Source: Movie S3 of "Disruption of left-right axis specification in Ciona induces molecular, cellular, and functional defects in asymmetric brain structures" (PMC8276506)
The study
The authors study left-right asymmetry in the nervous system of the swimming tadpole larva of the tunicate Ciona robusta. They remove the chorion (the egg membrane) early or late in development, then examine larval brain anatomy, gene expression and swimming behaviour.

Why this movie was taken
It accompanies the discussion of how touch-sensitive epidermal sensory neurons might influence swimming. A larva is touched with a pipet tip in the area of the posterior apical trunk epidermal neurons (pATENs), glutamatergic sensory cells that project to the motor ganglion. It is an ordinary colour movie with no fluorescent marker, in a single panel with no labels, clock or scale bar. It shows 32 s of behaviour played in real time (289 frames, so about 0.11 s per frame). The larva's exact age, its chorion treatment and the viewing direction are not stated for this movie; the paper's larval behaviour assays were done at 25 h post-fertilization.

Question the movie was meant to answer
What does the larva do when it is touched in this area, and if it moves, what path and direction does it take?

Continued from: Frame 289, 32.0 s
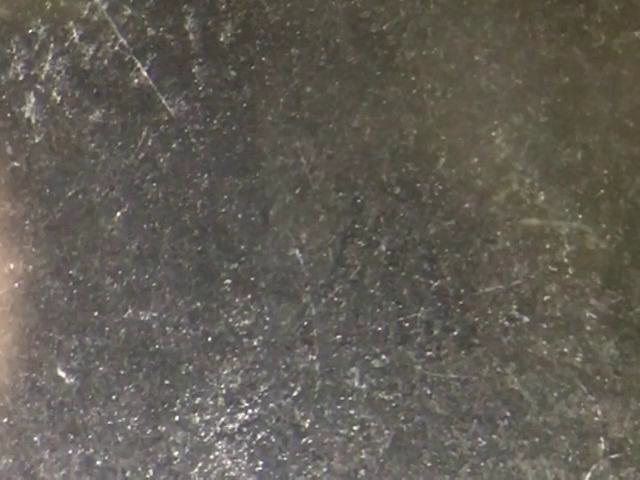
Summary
In *Ciona*, posterior trunk touch neurons contact ascending interneurons of the motor ganglion, which signal to relay cells in the brain; the motor ganglion drives alternating left and right tail muscle contractions (PMC13509005). Here, the larva lay straight and still for about 5 s, seen mainly as a thin line with its trunk end at or under the pipet. From about 3.4 s the pipet pushed the trunk end aside, and the body pivoted passively. A quick stroke of the pipet at 4.7–4.9 s was followed by a change of body shape at 5.2 s and by clear tail bending from 5.4 s. The larva then swam off trunk first and curved anticlockwise in this view. From 5.8 to about 12 s it made roughly two full anticlockwise turns close to the touch site, the second as a steady rotation almost on the spot after the pipet had left. It then swam three loops in the same sense, at about 13–17, 17–21 and 21–25 s, the third wider than the others, followed by a straighter run and a last partial turn. It stopped at about 28.5 s and stayed still to 32.0 s. Unequal left and right tail bending probably shaped the path.

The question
The movie answers most of it. After being touched near the trunk, the larva started a bout of about 23 s and circled repeatedly instead of fleeing straight. The views from 3.4 to 5.1 s show the trunk end being moved and released, those from 5.4 to 7.2 s the start of swimming, those from 8.6 to 12.0 s the rotation, those from 13 to 25 s the loops, and those from 28.5 s the stop, about four body lengths from the touch site. Every sustained turn is anticlockwise in this view. The exact contact point, pATEN firing and the larva's own turning side are not shown, because the tip covers the trunk and no dorsal landmark is visible. A single touch, with no swim before it, cannot show that touch caused the bias. In the same study's dimming movie, the two larvae labelled normal also swim anticlockwise loops without any touch and the two labelled inverted swim clockwise ones, so looping with a preferred sense is not special to touch and probably follows body asymmetry.

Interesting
First, swimming began about 0.3 to 0.6 s after the quick stroke, long outlasted the pipet, and ended without visible contact. A relayed pathway through the brain and a motor circuit that holds a decaying excited state would fit. The timing is fairly certain, but which contact was effective and the mechanism are guesses. Repeated timed touches with calcium imaging of the ascending motor ganglion neurons, and brief optogenetic activation of pATENs, would test it.

Second, the path opened from rotation on the spot to small loops, a wider loop and a straighter run, yet turned sharply again before the stop. The side bias may weaken as a touch-evoked drive fades, though changes in speed, depth or body tilt could do the same, and the last turn argues against a simple decay. Confidence is good for the path and low for the cause. High-speed tracking of bend amplitude and timing on each side would separate these.

Third, the resting tail at 32.0 s seems gently curved toward the inner side of the loops. A built-in curve could help produce the circling without neural asymmetry; unequal muscle action from the helical myofibrils of the tail has also been proposed for ascidian larvae (PMC8688927). Confidence is low. Comparing tail shape in anaesthetised larvae with their spontaneous and touch-evoked turning, with dorsal side known, would test it.

